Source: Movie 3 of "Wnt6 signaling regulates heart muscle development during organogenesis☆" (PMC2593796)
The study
The authors use antisense morpholinos to block translation of the secreted signalling protein Wnt6 in Xenopus embryos, and also overexpress Wnt6 or activate Wnt/β-catenin signalling at chosen stages, mainly to test what Wnt6 does in heart development. General morphology and behaviour of the injected embryos were also examined.

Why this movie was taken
It is one of three films of the response to a physical stimulus at stage 42. This one shows embryos injected with the Wnt6 morpholino Wnt6MO3; the companion films show embryos injected with Control Morpholino (Movie 1) and with a second Wnt6 morpholino, MO2 (Movie 2). Single panel: a group of whole embryos in a dish, in ordinary colour video with no fluorescent marker or stain. An instrument enters the field; the paper does not say what it is. The morpholino dose for this film, frame interval, duration and scale are not stated, and no clock, label or scale bar is visible in the frames supplied. The file is identified from its caption.

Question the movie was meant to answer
How, if at all, do Wnt6MO3-injected embryos respond to a physical stimulus at stage 42?

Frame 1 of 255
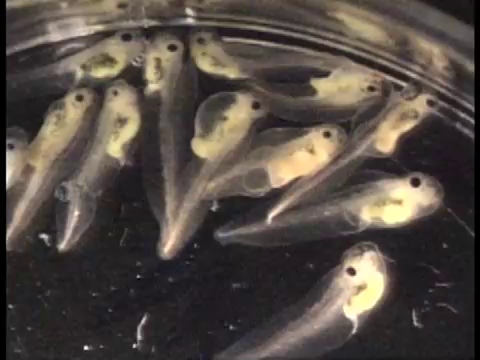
These are Wnt6MO3-injected *Xenopus* tadpoles at stage 42, about a dozen gathered near the dish wall, and the film is about to test the circuit that turns touch into swimming. In normal tadpoles, Rohon-Beard neurons in the trunk and tail and trigeminal neurons in the head sense skin contact. They excite hindbrain and spinal interneurons, whose rhythm generator drives motor neurons alternately on left and right, so the segmented muscle bends the tail in waves. A response would therefore need working skin sensation, central circuitry, neuromuscular synapses and muscle; a failure alone would not say which link was broken.

The body plan has formed: the tadpoles have pigmented eyes, yolk-rich guts and long, mostly straight tails with a muscular axis between transparent fins. Several bodies are not normal, however. One has a large clear swelling over its belly and another a clear sac behind the gut, probably oedema, which can follow poor heart or kidney function, though the frame cannot identify the cause. Most lie on their sides, as resting tadpoles of this age often do, so this posture does not indicate paralysis. No instrument is in view, and a single frame cannot show whether any animal is moving; this is the unstimulated starting state.

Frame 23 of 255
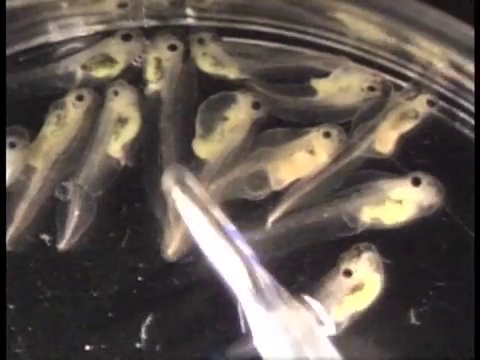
The tadpoles give no visible escape response as the instrument arrives among them. It enters from open water, reaches the two crossed tail tips and then lies across those tails, yet neither animal coils, beats its tail or swims away. Their heads and trunks keep the same places by the wall, and the neighbours also stay put. The nearest tadpole's tail briefly seems to fold beside the shaft, but its far end reappears beyond the shaft on the original line, and debris on the dish floor near its head shifts along with its eye. The fold is therefore probably refraction at the water surface around the shaft, not muscle contraction.

In normal *Xenopus* hatchlings, a trunk touch excites Rohon-Beard neurons, whose pathway recruits hindbrain neurons that start swimming about a tenth of a second later (PMC6292811). The stillness here could mean reduced sensation, circuit output or muscle contraction. However, the instrument may still be above the tails without pressing them, since overlap in this view does not prove contact, so a failed touch response is not yet established.

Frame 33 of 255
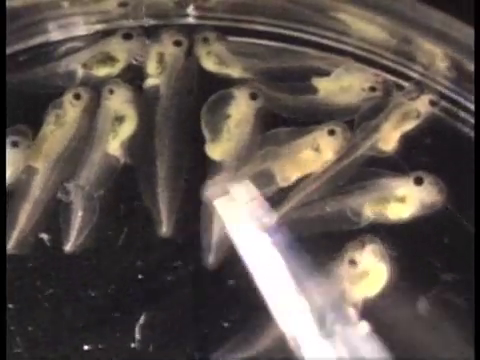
The tail of the tadpole with the swollen belly is now being pushed, and still no swimming starts. As the instrument moves sideways, this tail swings with it and uncrosses from its neighbour's, while the trunk pivots but the head stays almost in place. The tail keeps step with the tool and shows no coil or alternating bends, so it is probably being carried passively, its notochord and muscle blocks acting as a flexible rod. This makes real contact much more likely than it was when the tool first overlapped the tails.

The neighbour's tail settles nearly straight. The tadpole beside the shaft seems to turn and shift slightly, but floor debris next to it shifts as well, so refraction around the shaft probably explains this. Pushing a tail should excite Rohon-Beard endings in normal skin, so the touch-to-swimming pathway appears weak or silent in the pushed animal. The frames cannot separate lost sensation from failed circuit output or muscle contraction, and one push may be a weak stimulus.

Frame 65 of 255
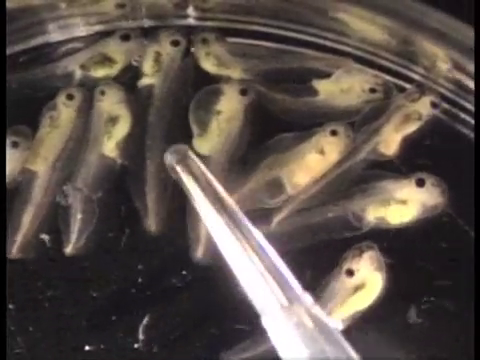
The touch-to-swimming pathway stays silent as the stimulus reaches more of the group. The swollen-bellied tadpole's tail is swept further, within about three frames, until it lies against its neighbour's, and its trunk pivots with it. The tail holds there for several frames, then drifts partway back. This single swing, hold and partial return fits passive displacement and recoil of a flexible body, since swimming muscle would produce repeated left-right bends and carry the animal forward.

The tool next crosses the neighbour's tail, which shifts a little away from it while the head stays by the wall, again without a coil or escape. The tadpole beside the shaft seems to turn back and forth in step with the tool, but static debris on the dish floor beside it moves in the same rhythm. Refraction around the shaft is therefore more likely than either nudging or muscle action.

Unresponsiveness therefore no longer rests on one animal, although contact with the second tail is only probable. A very brief twitch could be missed, but sustained swimming would have moved these animals away. The faulty step, whether sensory, central or muscular, remains unknown.

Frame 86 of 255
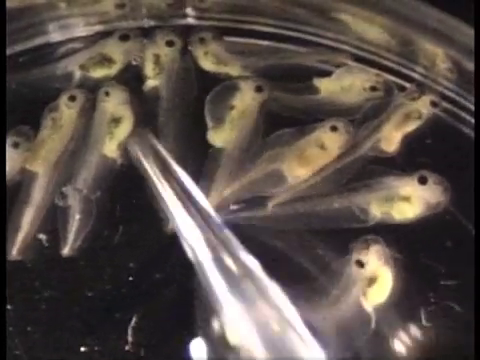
No animal starts swimming as the stimulus moves on, and the apparent writhing of the tadpole beside the shaft is probably optical. Its head image rocks and its trunk looks straighter and then strongly curved, but floor debris beside it rocks with it. Through most of this interval the far end of its tail stays visible beyond the shaft on its original line. The pale band on the other side, which resembles a sweeping tail, appears while the real tail is still in view, so it is probably a shadow or reflection at the dimpled water surface. These changes give no evidence that spinal rhythm or muscle is working in this animal, although a very small bend could be hidden.

The swollen-bellied tadpole is also quiet. The tip reaches the rear of its belly, yet it only shifts slightly toward its neighbours and keeps its shape. The tool then crosses to the flank of another tadpole, which barely moves, though contact there is uncertain. Poor responsiveness therefore extends across all the animals approached so far.

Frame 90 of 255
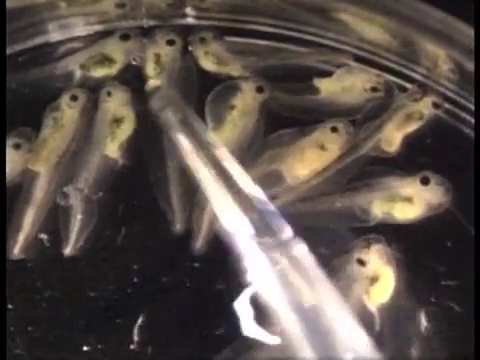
The tadpole whose flank the instrument had reached stays quiet after the tool leaves: its trunk stays curved and its tail straight, with no delayed coil or swimming. In normal *Xenopus* tadpoles, spinal and hindbrain rhythm neurons can keep swimming going after a brief touch, so a triggered bout should probably still be visible. The tool now reaches the tail base of the neighbour against the wall and overlaps the swollen-bellied tadpole, and both keep their heads in place and their tails extended. Contact is again uncertain.

There is another explanation for stillness near the wall. In normal tadpoles, pressure on the head when the cement gland attaches excites trigeminal sensory neurons that recruit GABAergic hindbrain inhibition and stop swimming (PMC8699619). Some of these animals might be attached, though no attachment is visible.

The tadpole beside the shaft still looks strongly curved close to it, but part of its tail shows again beyond the shaft on its original line. The curve is therefore probably still refraction, and nothing shows this animal swimming.

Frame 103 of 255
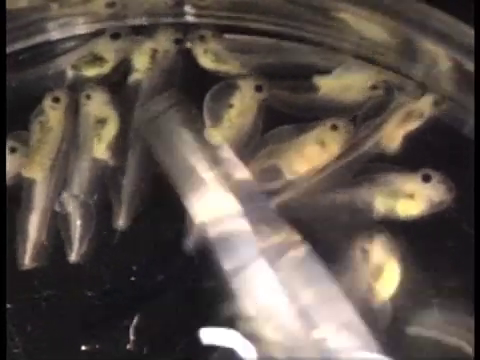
The tadpole against the wall is displaced, but no animal starts swimming. Within about two frames its tail swings toward its neighbours, then holds the new position. A touch-evoked flick could do this, but the tail stays nearly straight, shows no rebound or alternating bends, and the neighbours' heads shift the same way. A brief push by the tool or the water is therefore more likely, though the fastest part of the movement is not resolved. The swollen-bellied tadpole remains still.

The tadpole beside the shaft looks bent, with faint streaks on both sides of the shaft. The streak beyond the shaft is its real tail, which keeps its original line, whereas the one on the other side appears over bare dish and is probably a shadow or reflection. When its head smears as the tool rises, debris on the dish floor beside it smears too, so the water surface is being disturbed. Spinal rhythm and muscle activity are not shown in this animal, and the group remains unresponsive.

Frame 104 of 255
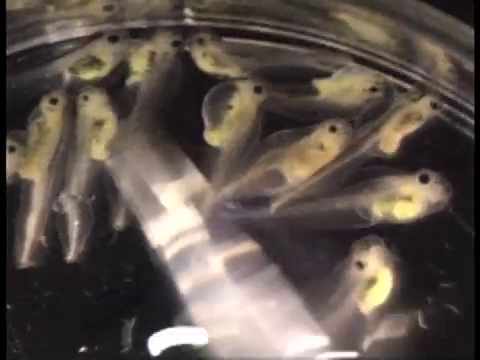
The tadpoles stay passive as the stimulus is withdrawn. The animal beside the shaft was smeared in the previous frame and its eye and belly are now distinct, but debris on the dish floor beside it blurred and cleared at the same time. The change therefore probably reflects the water surface settling as the tool lifts, rather than a fast body bend slowing between left and right strokes. Its remaining shift is small, and one step could not show a rhythm.

As the tool slides off them, the tails of the swollen-bellied tadpole and the neighbour with the clear sac come into view, straight and without a coil. Release from possible contact therefore evokes no visible response in either animal, and none of the group escapes.

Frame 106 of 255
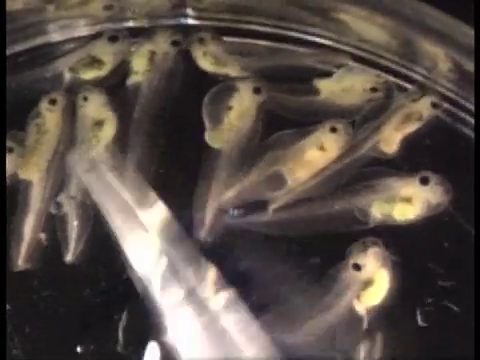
The stimulus moves to a new animal, and the group still shows no swimming. The tip overlaps the rear gut and tail base of a tadpole on the far side of the group. That animal's head and visible tail tip stay in place, with no coil yet, but contact is unproven and a response may still be to come. The swollen-bellied tadpole's tail, now uncovered to its tip, remains straight and still.

The curved tadpole's eye and yolky gut are sharp, and its head has shifted only slightly. A pale haze lies beside its tail, but this haze spreads over bare dish near the tool and is probably its shadow or reflection. It cannot be taken as a sweeping tail, so this animal gives no sign that a spinal rhythm has been triggered or has outlasted the tool's move away from it.

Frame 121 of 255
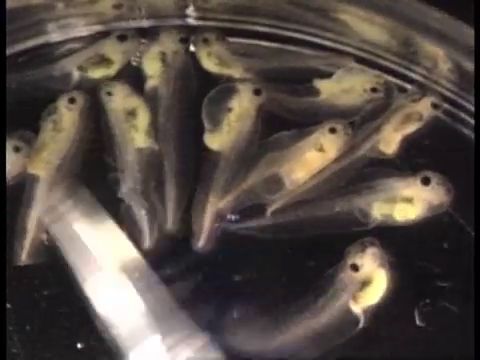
The newly probed tadpole now changes position abruptly, but probably because it is pushed rather than because it swims. While the tip rests at its tail base, its body at first holds still. Then, with the tool barely moving toward the neighbours, its trunk swings that way in a quick step, and its tail reappears on the other side of the shaft. The adjacent tadpole and those at the wall shift in the same direction, fitting force carried through the water or from body to body. The shaft hid part of the tail during the swing, so a single touch-evoked flick is not excluded. No later bends follow, however, so a sustained bout was not triggered. The tail margin looks ragged, possibly from damaged or malformed fin.

The curved tadpole's tail stays hazy near the tool, but its head and gut change little, and surface shadows blur the bare dish there as well, so muscle activity is not shown. The tip now overlaps the next tadpole's tail base, which shows no coil yet.

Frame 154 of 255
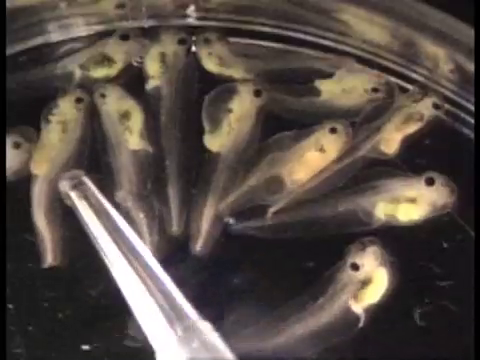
The tadpole now being probed probably gives a weak muscular response, but no escape. At first its tail stays straight while the tip overlaps its rear gut. The tip then moves to its tail base, the trunk shifts toward the neighbours, and the tail takes on a shallow S-shaped bend. The tail is smeared at two moments while its belly stays fairly sharp. Its end swings toward the neighbours, then partly back, and the bend remains when a gap opens between tip and body. A passive rod carried by the tool should relax, so axial muscle may be contracting, perhaps through Rohon-Beard input to the spinal circuit. Body roll could instead expose a fixed kink, and water moved by the tool, which looks like a hollow pipette tip, could swing the tail.

Either way, no thrust develops: the animal gains no ground. The tadpole with the ragged tail shifts slightly without swimming, and the curved one stays in place, with haze near the shaft but no clear bend of its own.

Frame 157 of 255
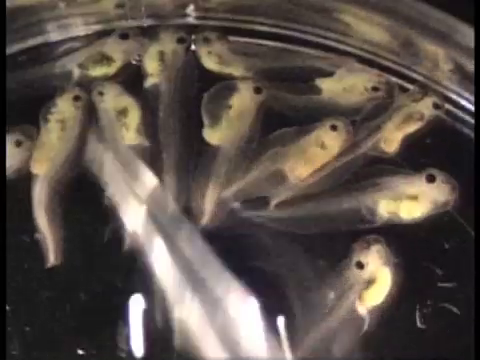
The last probed tadpole does not swim once the tip blurs and leaves it. Its S-shaped tail barely changes, whereas normal swimming muscle contracts in brief, alternating bursts. This weakens my previous reading of active contraction: a fixed axial bend, or one exposed by body roll, now seems more likely, although a sustained contraction remains possible.

The tool crosses over the ragged-tailed tadpole, whose fin edge emerges on the shaft's other side. Its tail may have swung, but most of it is hidden. The wall animals keep their heads in place, and none escapes.

The curved tadpole's trunk seems to straighten and a haze spreads beside it, but the shaft passes close by at the same moment, and its eye and gut shift only a little. Refraction and shadow from the moving shaft explain this better than a body bend.

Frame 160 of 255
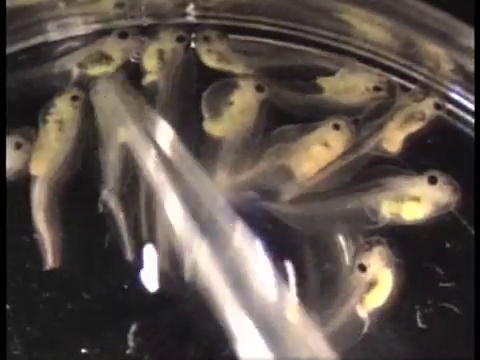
The ragged-tailed tadpole still does not coil or swim as the stimulus moves from its trunk to its head. The tip advances over its belly and eye, while the tail, now uncovered on the other side of the shaft, points away from the wall and then holds almost the same line. My earlier suggestion that this tail swung is therefore weakened: much of its apparent movement may be the shaft uncovering it. Head skin is served by trigeminal neurons rather than Rohon-Beard cells, so if the tip is touching, a second sensory route also fails to start swimming. That would make a tail-only sensory fault a less likely explanation, but contact is unproven and the head itself is now hidden.

The last probed tadpole keeps its bent tail after release, again favouring a fixed bend. The curved tadpole shifts only slightly beside the shaft, with no sign of escape. Nearby tail tips blur as the tool passes, possibly through a disturbed water surface, so this is not clear evidence of contraction.

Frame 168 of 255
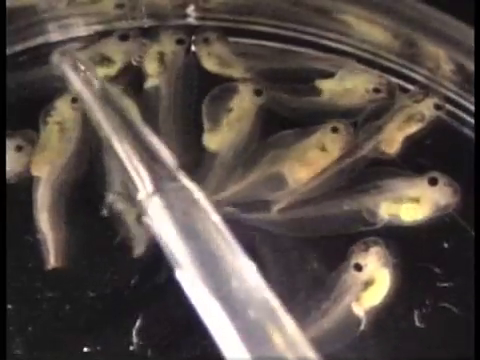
The ragged-tailed tadpole stays quiet when the tip leaves its head. Its eye comes into view and the tail stays extended, so probable head contact has triggered no prompt swimming through the trigeminal route. Then, as the shaft sweeps back across it, part of its yolky gut appears on the other side and its narrow tail looks broad and frayed within a frame or two. Only the part close to the shaft changes, so refraction at the water surface is a likely explanation. Pressure that rolls the body, or a single axial muscle flick, is also possible. One change cannot show a rhythm.

The curved tadpole's trunk looks straighter now that the shaft lies farther along its tail, and the haze beside it clears. This again fits optical effects around the shaft, and it gains no ground. The tip now overlaps the tail of a wall tadpole, whose head holds its place with no visible coil. The bent-tailed neighbour keeps its bend and does not swim away.

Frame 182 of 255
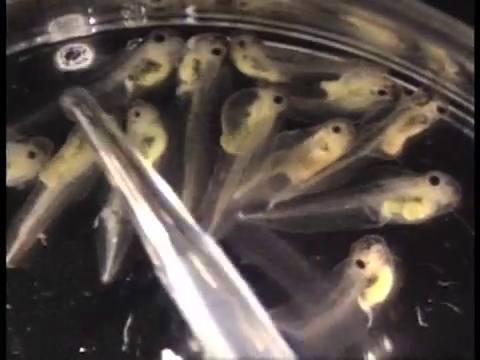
The tadpoles nearest the tip are probably swept aside by water expelled from the pipette, and this stronger stimulus still triggers no swimming. A bubble-like ring forms at the opening and stays behind when the tool withdraws. As it forms, the nearest wall animals and the bent-tailed tadpole smear together. The wall animals move away from the tip, the swollen-bellied one less so, and the farthest hardly at all, as expected of a spreading jet. They then hold their new places without coils or repeated bends. In normal tadpoles the lateral line helps water currents evoke turning and swimming (PMC8794055), so a jet should add a second sensory drive to touch, yet neither recruits sustained swimming here.

The bent-tailed tadpole pivots, and its tail now looks nearly straight, so my fixed-bend explanation is weakened; the bend may have been contraction or a rolled view. The ragged-tailed tadpole's tail regains a clean leaf-like outline as the shaft edge moves off it, favouring optical distortion over an active flick. The pale band between the curved tadpole and the tool is probably a shadow or reflection, so it does not show a beating tail.

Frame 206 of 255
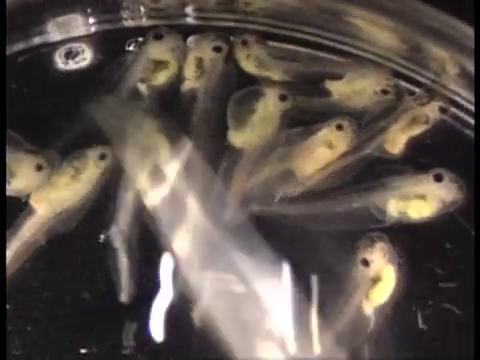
No animal swims during a long period in which the tool stays among them. The curved tadpole's pale haze fans out, disappears, returns and fades again, while its eye and gut shift little. Debris on the dish floor beside it shifts in the same rhythm, so the recurring haze probably follows small changes in the water surface around the shaft, not cycles of its spinal circuit.

The ragged-tailed tadpole's tail changes more than once between narrow and broad while the shaft moves only slightly. A fixed mark on the dish floor just beyond it leans and straightens over the same period, most closely in step with the tail later on. The changing outline is therefore probably also refraction, and earlier signs of roll or flicking in this tail are correspondingly weak. The tail ends up straight and extended as the tool blurs and lifts, with no escape.

The bent-tailed animal moves away from the wall, while the nearest wall tadpole pivots the other way, probably pushed by the tip or displaced water. Neither swims on release, and the swollen-bellied tadpole stays quiet.

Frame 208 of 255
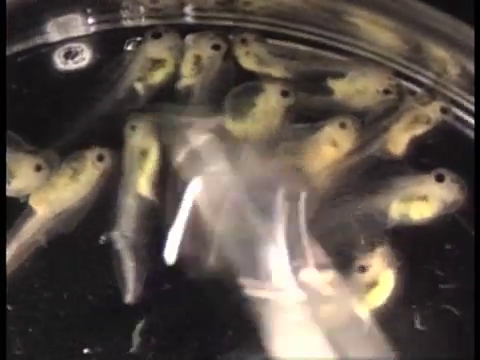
The ragged-tailed tadpole stays quiet as the shaft comes off its trunk, so release from this prolonged probable contact triggers no swimming. Its eye and yolky gut come into view, the trunk is nearly straight, and the extended tail keeps almost the same line. The two lateral tadpoles beside it also hold their places.

The stimulus has jumped sideways to overlap the rear belly of the swollen-bellied animal, which shifts slightly, with its head still beside its neighbours and no coil. That may be a push by the tool or water, and contact is unproven. Several tails beyond it are now hazy, but the moving tool and a disturbed water surface could blur them, so this is not good evidence of muscle contraction.

The curved tadpole's head and gut shift a little and smear as the shaft reaches it and hides its tail. The moving shaft and the water surface around it could produce this without any body movement. This single abrupt step gives no evidence of a rhythm, and no animal escapes.

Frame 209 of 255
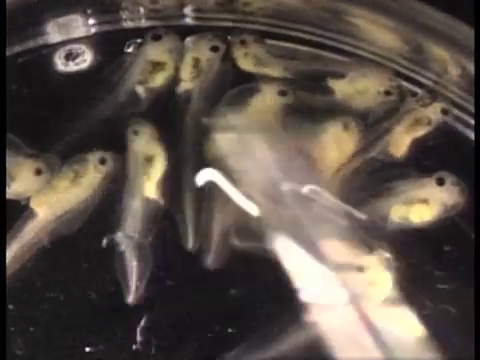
The swollen-bellied tadpole and its wall neighbour still start no swimming as the stimulus sweeps across the group. The tool now lies over the swollen-bellied animal's rear belly, whose outline shifts and looks flattened while the eye barely moves. Pressure could deform the fluid-filled belly, but the clear pipette may also distort the view. Two tails uncovered beside the shaft, one from the wall tadpole and the other probably from the swollen-bellied animal, hang nearly straight with no coil.

The ragged-tailed tadpole's tail looks broad again, with its fin exposed, now that the shaft has left its body. A fixed mark on the dish floor beyond it sharpens in the same step, so the animal is probably just being seen without distortion rather than rolling or twisting. The two lateral tadpoles stay quiet.

The curved tadpole's eye holds its place under the shaft. A faint streak beyond the shaft could be its tail or a reflection, and no swimming movement can be recognised.

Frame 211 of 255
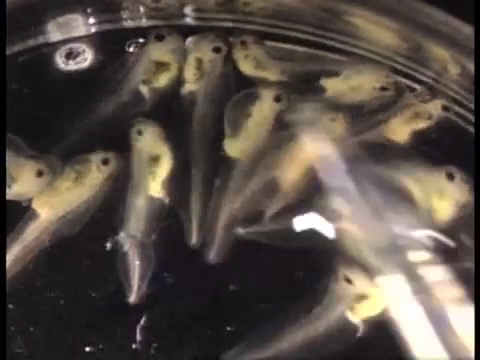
The stimulus moves across to the animals farther along the wall, and no tadpole escapes. Over two frames an outlying tadpole's yolky gut seems to swing round beneath its eye and its trunk looks arched, while its head shifts less. The change appears just as the shaft and its curved reflections reach this animal, so refraction at the disturbed water surface is the likeliest cause. A push, or a single axial muscle bend, remains possible, but no opposite bend follows yet.

The swollen-bellied tadpole stays quiet on release, its tail straight. Its belly is rounded again at once, so the earlier flattening was optical distortion through the pipette or brief elastic compression.

The curved tadpole's head emerges beside the shaft, showing that the faint streak I could not assign was its tail. That tail keeps one clear line without haze once the shaft no longer lies over it, as expected if the earlier haze came from the tool and water surface. The ragged-tailed animal holds its posture.

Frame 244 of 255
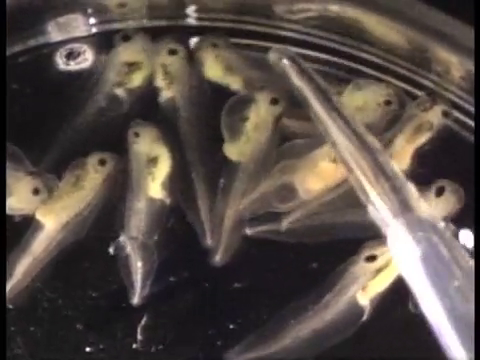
No animal starts swimming as the stimulus returns to the wall. With the shaft away from most of its body, the curved tadpole lies in almost exactly the posture it had before the tool arrived, and its tail keeps one clear line. Its head and eye stretch whenever the shaft overlies them and regain their shape when it moves off, so refraction or a distorted water surface explains this better than bending. The same effect probably flattened the swollen belly and produced the earlier haze and apparent bends.

The tip reaches the tail of the third wall tadpole, and the three wall animals then slide away together, mostly at the end. The middle one pivots with a straight tail, so force from the tip or water is likelier than separate escapes. Because their heads move along the wall, firm cement-gland attachment there is a weaker explanation for their stillness.

The outlying tadpole's head seems to shift toward its neighbours and back as the shaft crosses it, while its tail tip stays put. When the shaft moves off, its eye is close to its former place, so its earlier arching was probably optical too. The ragged-tailed and swollen-bellied animals remain quiet.

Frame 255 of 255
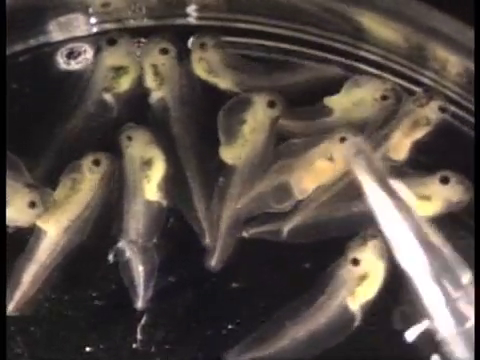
The touch-to-swimming pathway still produces no escape as the film ends with the tip beside the head of the tadpole with the clear sac behind its gut. Trigeminal neurons would sense contact there, yet its trunk and tail hold their line. Contact is unproven, and the film stops too soon to exclude a delayed response.

The third wall tadpole's tail, uncovered as the tip leaves, lies gently curved along the wall without coiling. The three wall animals drift slightly the same way as several distant tadpoles, which fits moving water rather than separate muscle responses. The two tadpoles nearest the shaft seem to change head and belly shape, but their rounded contours return as it moves off, favouring optical distortion over bending.

Across the film, probable touches to tail, flank and head, and a probable water jet, triggered no sustained swimming in any animal. The curved tadpole ends in its starting posture, so its earlier apparent tail beating does not show that motor circuit and muscle work. Linking this poor response to Wnt6 loss requires the control film, and the failing step remains unidentified.

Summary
In normal *Xenopus* tadpoles, Rohon-Beard neurons in the trunk and tail and trigeminal neurons in the head sense touch and excite hindbrain and spinal circuits. Motor neurons then drive axial muscle alternately on left and right, producing swimming. Here, none of about a dozen Wnt6MO3 tadpoles showed a sustained escape. Times are frame numbers because the interval is unknown.

The pipette-like tool reached the tails by frame 23, and by frames 33–65 it swung the swollen-bellied tadpole's tail like a passive rod. Probable contacts with other tails and flanks followed, then with a head at frame 160. Probable water expulsion at about frames 173–174 swept animals aside, but none swam. One curved tadpole beside the shaft seemed to bend and beat its tail at times before frame 206. This was probably refraction and shadow at the water surface: static debris on the dish floor moved with its head, its real tail kept its line beyond the shaft, and at frame 218 it lay almost exactly as in frame 1. At frame 255 most animals remained near their starting places, displaced mainly by the tool or water.

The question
The movie largely answers the question: Wnt6MO3-injected tadpoles showed no escape swimming to repeated probable touches and a probable water jet. The best evidence is frames 33–65, where the tail moved with the tool, frames 160–168 around the head, and frames 173–182, where displaced animals stayed quiet. A weak response in the bent-tailed animal (frames 137–172) remains possible.

The control film shows what a response looks like. In Movie 1 a similar tool was used on seven control-morpholino tadpoles; touched animals shot away within a few frames, and four swam out of view. The authors' caption for Movie 2 reports no swimming reaction with the second Wnt6 morpholino. Together these make a Wnt6-dependent deficit likely, though the stimulus was not calibrated and no rescue is shown. Actual contact, force and brief twitches are not resolved in Movie 3. It cannot identify a sensory, central or muscular fault, and gives no clear evidence that the motor circuit works in any animal.

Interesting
1. One tadpole's tail was straight until frame 136, held an S-shaped bend from about frame 137 to 172 while the tip touched or left its tail base, and was straight again from frame 174 after the group was swept aside. I am confident of the bend but not its cause: body roll exposing a kink is likeliest, and a sustained weak contraction is possible. High-speed video of isolated animals, ventral-root recordings and direct muscle stimulation would separate sensory, circuit and muscle faults.

2. Two tadpoles carried clear swellings, one over the belly and one behind the gut, from frame 1 to frame 255. I am confident of the swellings and fairly confident of oedema. Poor heart, lymphatic or kidney function could cause it, and illness might also depress behaviour. Heartbeat imaging, tracer clearance, scoring against controls and morpholino-resistant Wnt6 rescue would test this.

3. One tail had a ragged fin margin before the tool arrived (frames 1, 121, 255). In chick limb buds Wnt6 is expressed in the surface ectoderm (PMC2859743), so a skin or fin defect is possible, but this is a guess; handling damage is equally plausible. Blinded scoring, histology and sensory-ending staining in undisturbed siblings could distinguish them.

